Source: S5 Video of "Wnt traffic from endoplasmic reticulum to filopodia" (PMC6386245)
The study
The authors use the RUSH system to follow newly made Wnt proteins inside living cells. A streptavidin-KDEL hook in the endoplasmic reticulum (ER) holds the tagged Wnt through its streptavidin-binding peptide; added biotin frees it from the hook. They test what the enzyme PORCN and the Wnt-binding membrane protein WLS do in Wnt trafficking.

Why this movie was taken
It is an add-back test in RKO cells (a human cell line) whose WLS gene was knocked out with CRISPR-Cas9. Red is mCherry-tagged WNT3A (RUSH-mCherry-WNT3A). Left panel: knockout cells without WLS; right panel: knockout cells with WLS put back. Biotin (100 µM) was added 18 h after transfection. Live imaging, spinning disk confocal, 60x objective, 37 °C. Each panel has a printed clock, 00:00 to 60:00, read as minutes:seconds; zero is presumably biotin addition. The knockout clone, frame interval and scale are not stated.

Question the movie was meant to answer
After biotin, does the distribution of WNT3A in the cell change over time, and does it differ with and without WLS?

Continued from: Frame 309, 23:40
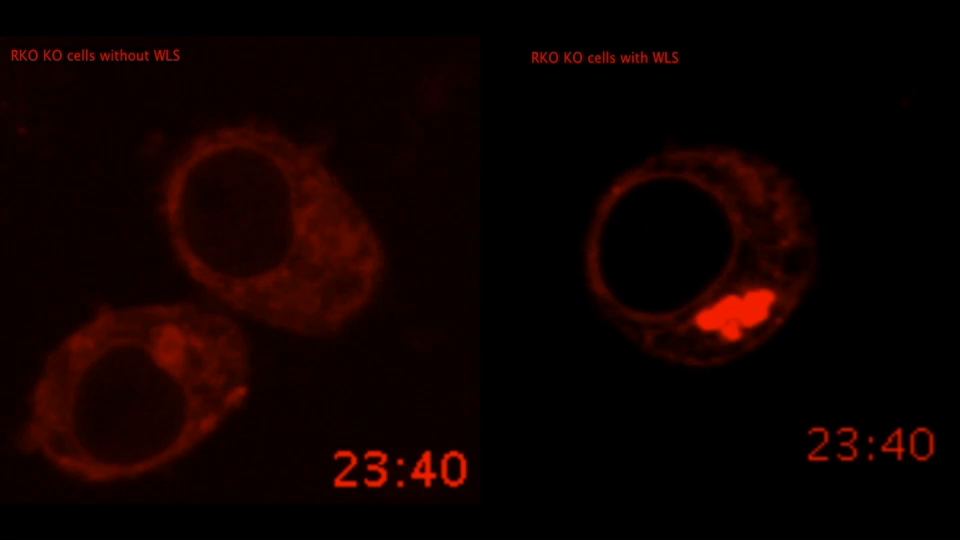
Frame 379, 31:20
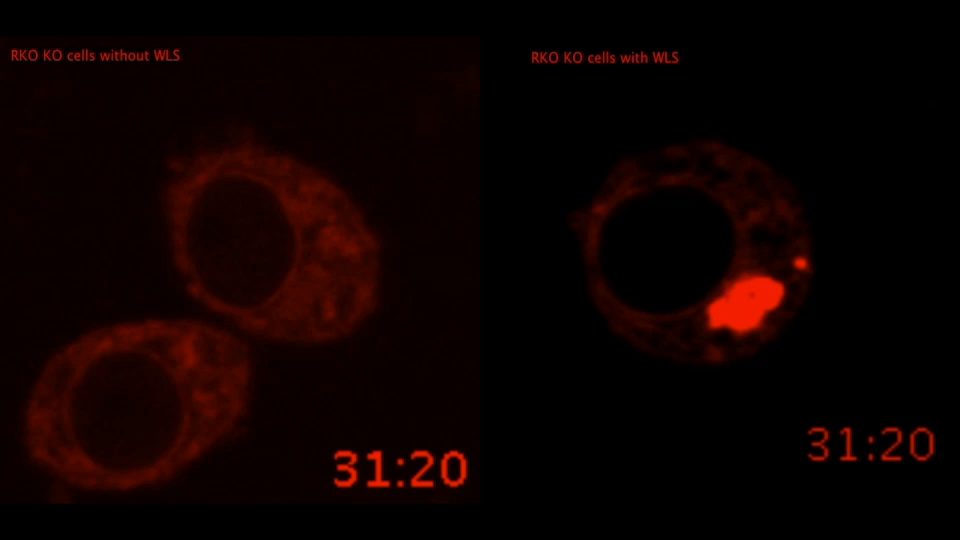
The rescued cell is still adding WNT3A to its Golgi-like store while small bright structures collect beside it and the ER supply runs down. After 24:00 the store swells, reaching its largest outline at about 27:00 and staying large and compact to 31:20, so delivery still at least matches exit, although a tilt of the ribbon could add to the change. Small projections at its outer end at 25:00 and 26:00, and a spot beside it at 27:00, could be forming carriers or ribbon edges. From 28:20 one bright spot can be followed in every 20 s image, lying between store and cell edge. It brightens, but drifts outward by less than a tenth of a nuclear diameter in three minutes. That is far too little for a carrier running along a microtubule; a tethered carrier, or an endosome holding WNT3A, fits better, and fusion is not seen. The nuclear envelope and mesh look fainter, through continued export and some bleaching, and the panel's dark display cut-off exaggerates the fading of dim structures.

The knockout cells still hold WNT3A in the ER. The lower cell's patch shrinks and fades, and its edge spot is not distinct after about 25:40, perhaps through focus; neither suggests growing export. The upper cell's patches come and go.

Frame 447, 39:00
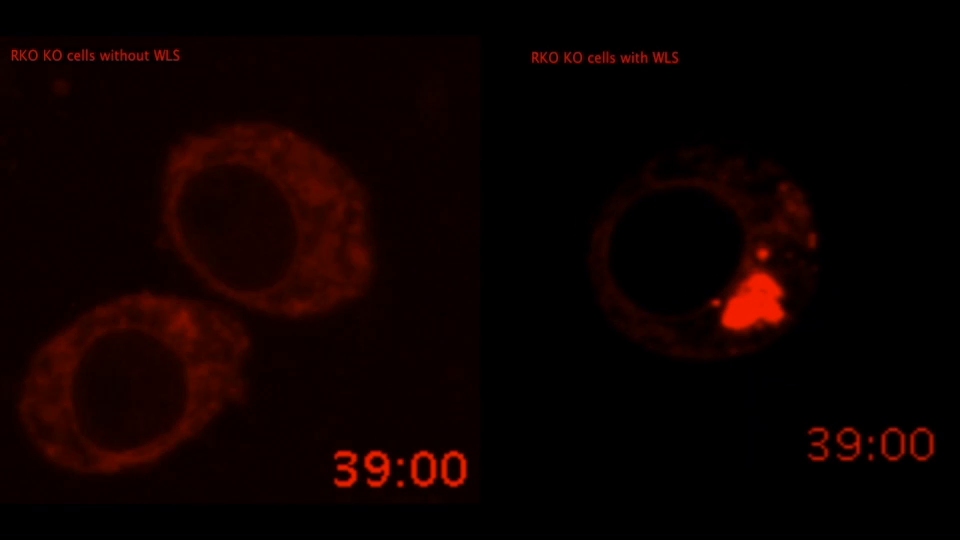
The rescued cell keeps a large Golgi-like store with a few bright, long-lived structures around it, while its ER signal keeps falling. Bright spots are most numerous at about 30 to 36 min, with three between the store and the cell edge at 33:40, and fewer stand out afterward. The spot near the edge stays until 36:00, weakens by 36:20 to 36:40 and is gone by 37:20, so it lasted about eight minutes almost in place. A second spot touches it at 32:40 and is not seen separately at 33:00, so the two may have merged. Such behaviour suits an endosome or a tethered carrier better than prompt fusion with the surface, and its loss could be fusion or a focus change. Another spot approaches the store from 37:40 to 38:00 and stays close to it to 39:00, so not every spot is heading outward. The store becomes lobed and slightly smaller in outline, which only hints at exit beginning to outpace supply. The ER and nuclear envelope are now faint, with bleaching and the display cut-off contributing, and no surface rim forms.

The knockout cells still hold WNT3A in the ER. The lower cell's patch is still there, so its earlier fading was probably focus, and brief edge spots at 33:40 and 37:40 do not establish export.

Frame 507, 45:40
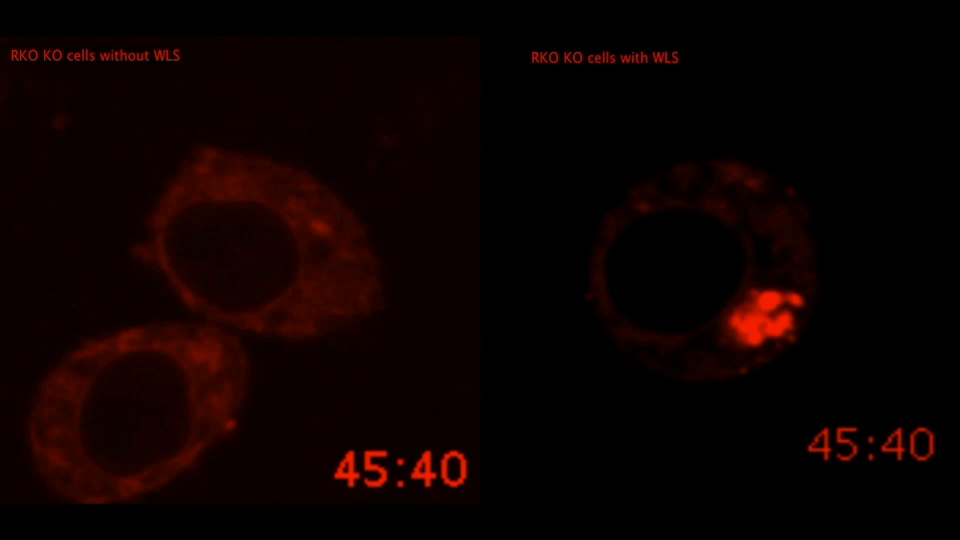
The rescued cell is probably now losing WNT3A from its Golgi-like store faster than the depleted ER refills it. The store is a solid, near-saturated body until about 41:00, then roughens at its outer face. Small projections point toward the nearby cell edge at 43:20 and several dots surround it at 44:20. By 45:40 it resolves into separate lobes with dimmer gaps and an arm reaching outward. Tubules and carriers budding from the Golgi would look like this, but a tilted ribbon, bleaching below saturation or some Golgi loosening could contribute. The two spots beside the store at 39:00 are gone by 40:00, and later ones cannot be linked into tracks, so fusion and secretion remain unseen. No surface rim forms.

The knockout cells still hold WNT3A in the ER, including the nuclear envelope. The upper cell's spot beside the nucleus and the lower cell's edge spot last from about 43:20 and 42:20 without growing into a Golgi-like store, so they look more like aggregates or endolysosomes than export.

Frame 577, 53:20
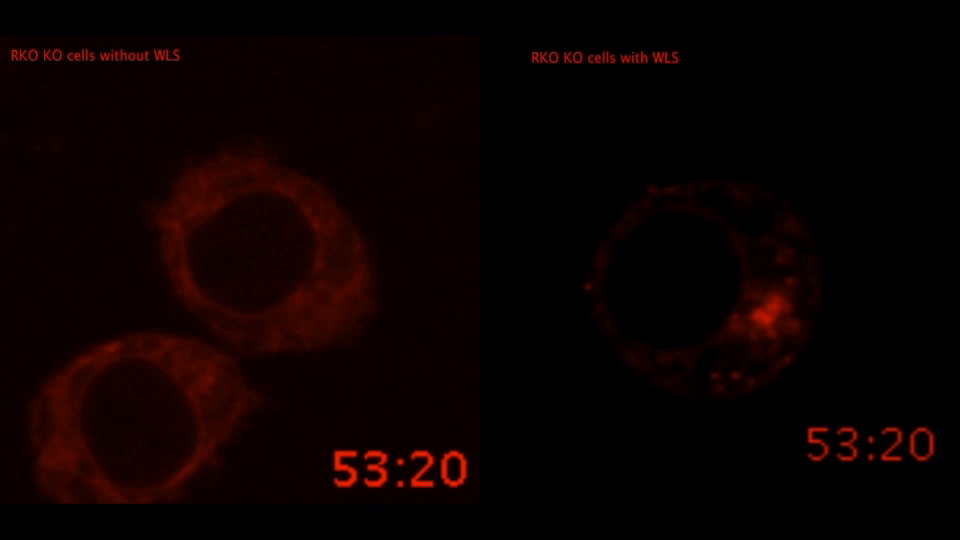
The rescued cell is probably losing WNT3A from its Golgi-like store faster than it arrives. The store is compact again at 47:00, so the lobes at 45:40 were partly a focus effect, but it is smaller than at 41:00. After 48:00 the decline steepens: the store shrinks and dims by 49:20, breaks into lobes and dots by 50:40, and is a weak, diffuse patch at 53:20. It flickers on the way, brighter at 50:00 and 51:00, so focus distorts single frames, but the trend continues while the knockout cells barely dim, so bleaching alone does not explain it. A handful of small spots lie around the store and at the cell edge, even beyond the nucleus. They stand out partly because the ER behind them has faded; at most a few more are bright than before. They could be dispersing carriers, endosomes or Golgi fragments; the intact nucleus argues against mitotic Golgi breakup. The imaged slice loses WNT3A overall, instead of merely redistributing it, which would fit secretion, but neither fusion nor a surface rim is seen, so secretion is inferred.

The knockout cells still hold WNT3A in the ER. The upper cell's bright spot beside the nucleus lasts to 51:40 and the lower cell's edge spot to about 47:40, without a comparable Golgi filling and emptying cycle. This strengthens the case that export here depends on WLS.

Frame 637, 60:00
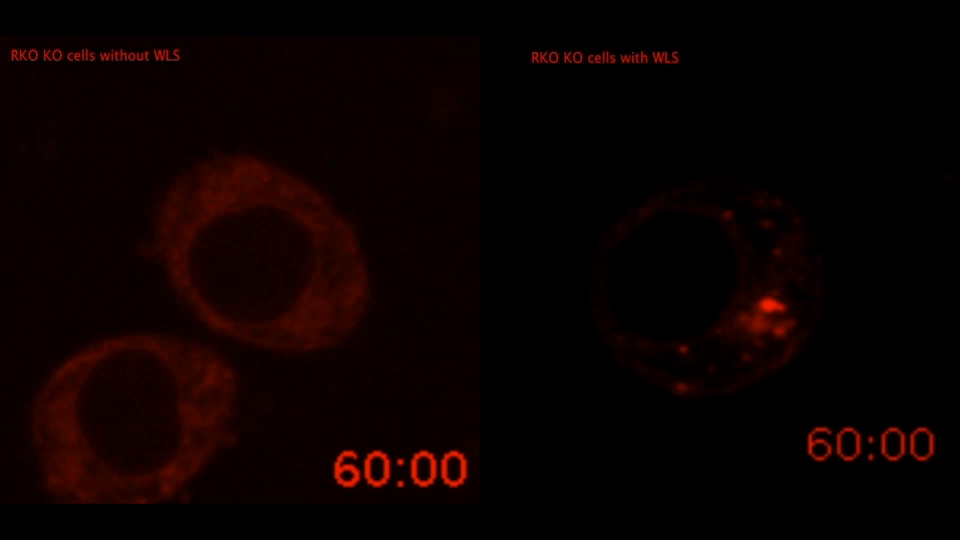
The rescued cell ends the hour with a reduced Golgi-like store and scattered small structures, and only a faint ER signal. The store regains a compact, bright, lobed form at about 58:40 to 59:40, so focus had deepened its earlier fading. It remains about half, or less, of its 47:00 signal, so net loss is likely. Separate spots keep changing position and number, reaching the cell edge at 58:40 to 60:00, as carriers or endosomes would. Total WNT3A in the imaged slice has fallen by roughly half since 47:00, while the knockout cells dim by under a tenth. Bleaching alone would not produce that difference; secretion, degradation or movement out of the plane could. The nuclear envelope and mesh are very faint, through export, bleaching and a display that cuts off dim signal. Fusion, a surface rim and secretion are never seen.

The knockout cells still hold WNT3A in the ER and nuclear envelope, and the upper cell's streaks at 54:20 and 59:00 do not last. After an hour, biotin has produced no comparable export there, supporting a WLS requirement for efficient ER exit. Only three cells are shown, and unhooking in the knockout is not independently verified.

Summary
RKO cells make WNT3A in the ER, where the streptavidin-KDEL hook holds it until biotin competes it off. From other work, PORCN adds a lipid to Wnt and WLS carries lipidated Wnt onward (PMC10112924). All three cells begin with WNT3A in the nuclear envelope and ER mesh (00:00). In the rescued cell, WNT3A begins gathering beside the nucleus at about 03:20 to 04:20 and forms a ribbon-like, very probably Golgi, store by 08:20, as the ER dims. The store is largest at about 27:00 to 30:00, declines slightly after about 42:00 and steeply after 48:00. A first lasting spot outside it appears at 16:20, and brighter ones from 28:20. These are candidate carriers or endosomes; most stay near the store or cell edge. By 60:00 a reduced store, scattered spots and a faint ER remain. The knockout cells keep WNT3A mainly in the ER for the hour. Their patches never go through a comparable filling and emptying cycle. Membrane fusion and secretion are not seen.

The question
Yes: WNT3A redistributes after biotin in the rescued cell, from ER (00:00) to a Golgi-like store (14:20, 31:20), then to a reduced store and scattered spots (60:00). Without WLS, it remains ER-like at the same times. The movie answers clearly for these three cells that the distributions differ, and supports WLS being needed for efficient ER exit. In the paper's companion movie, a wild-type RKO cell fills a Golgi-like cluster from about 03:20 and another WLS knockout cell does not, so the rescued cell matches normal timing. As a general test it answers only partly: one rescued cell, no Golgi or plasma-membrane marker, no check that the hook released WNT3A in the knockout, and unknown expression levels. The knockout ER itself fades by about half, so much of the rescued cell's late ER dimming may be bleaching, exaggerated by a display that cuts off dim signal. Neither can explain the new, growing store, and bleaching alone does not explain the steep late loss of signal. Slow or minor WLS-independent export is not excluded.

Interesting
1. WNT3A stays in the Golgi-like store for roughly 40 minutes. This could reflect slow Golgi exit, or continued ER supply balancing exit. It is not peculiar to the rescue: companion movies show a wild-type RKO store still bright at 34:20 and Golgi-like WNT3A in a HeLa cell after an hour. The cause is uncertain, since saturation hides turnover. Photobleach the ER or the store and measure refilling, with a Golgi marker and another RUSH cargo for comparison.

2. Spots reach the rescued cell's edge without any WNT3A rim forming; one stayed between store and edge from 28:20 to about 36:20, brightening but barely moving. It might be a tethered carrier, or an endosome holding WNT3A. Meanwhile the slice loses about half its signal after 47:00, as secretion, degradation or movement out of the plane would cause. Confidence is low. Combine faster volume imaging, TIRF, endosome markers, dynamin inhibition and medium blots.

3. The lower knockout cell has a juxtanuclear patch, looped at 14:20. It is already there at time zero, about twice as bright as the nearby ER, and stands out no more 17 minutes later, so dense ER or an aggregate is likelier than Golgi entry after biotin. Confidence is moderate. Test with Golgi and ER-exit-site markers, PORCN inhibition and a lipidation-site mutant across many cells.

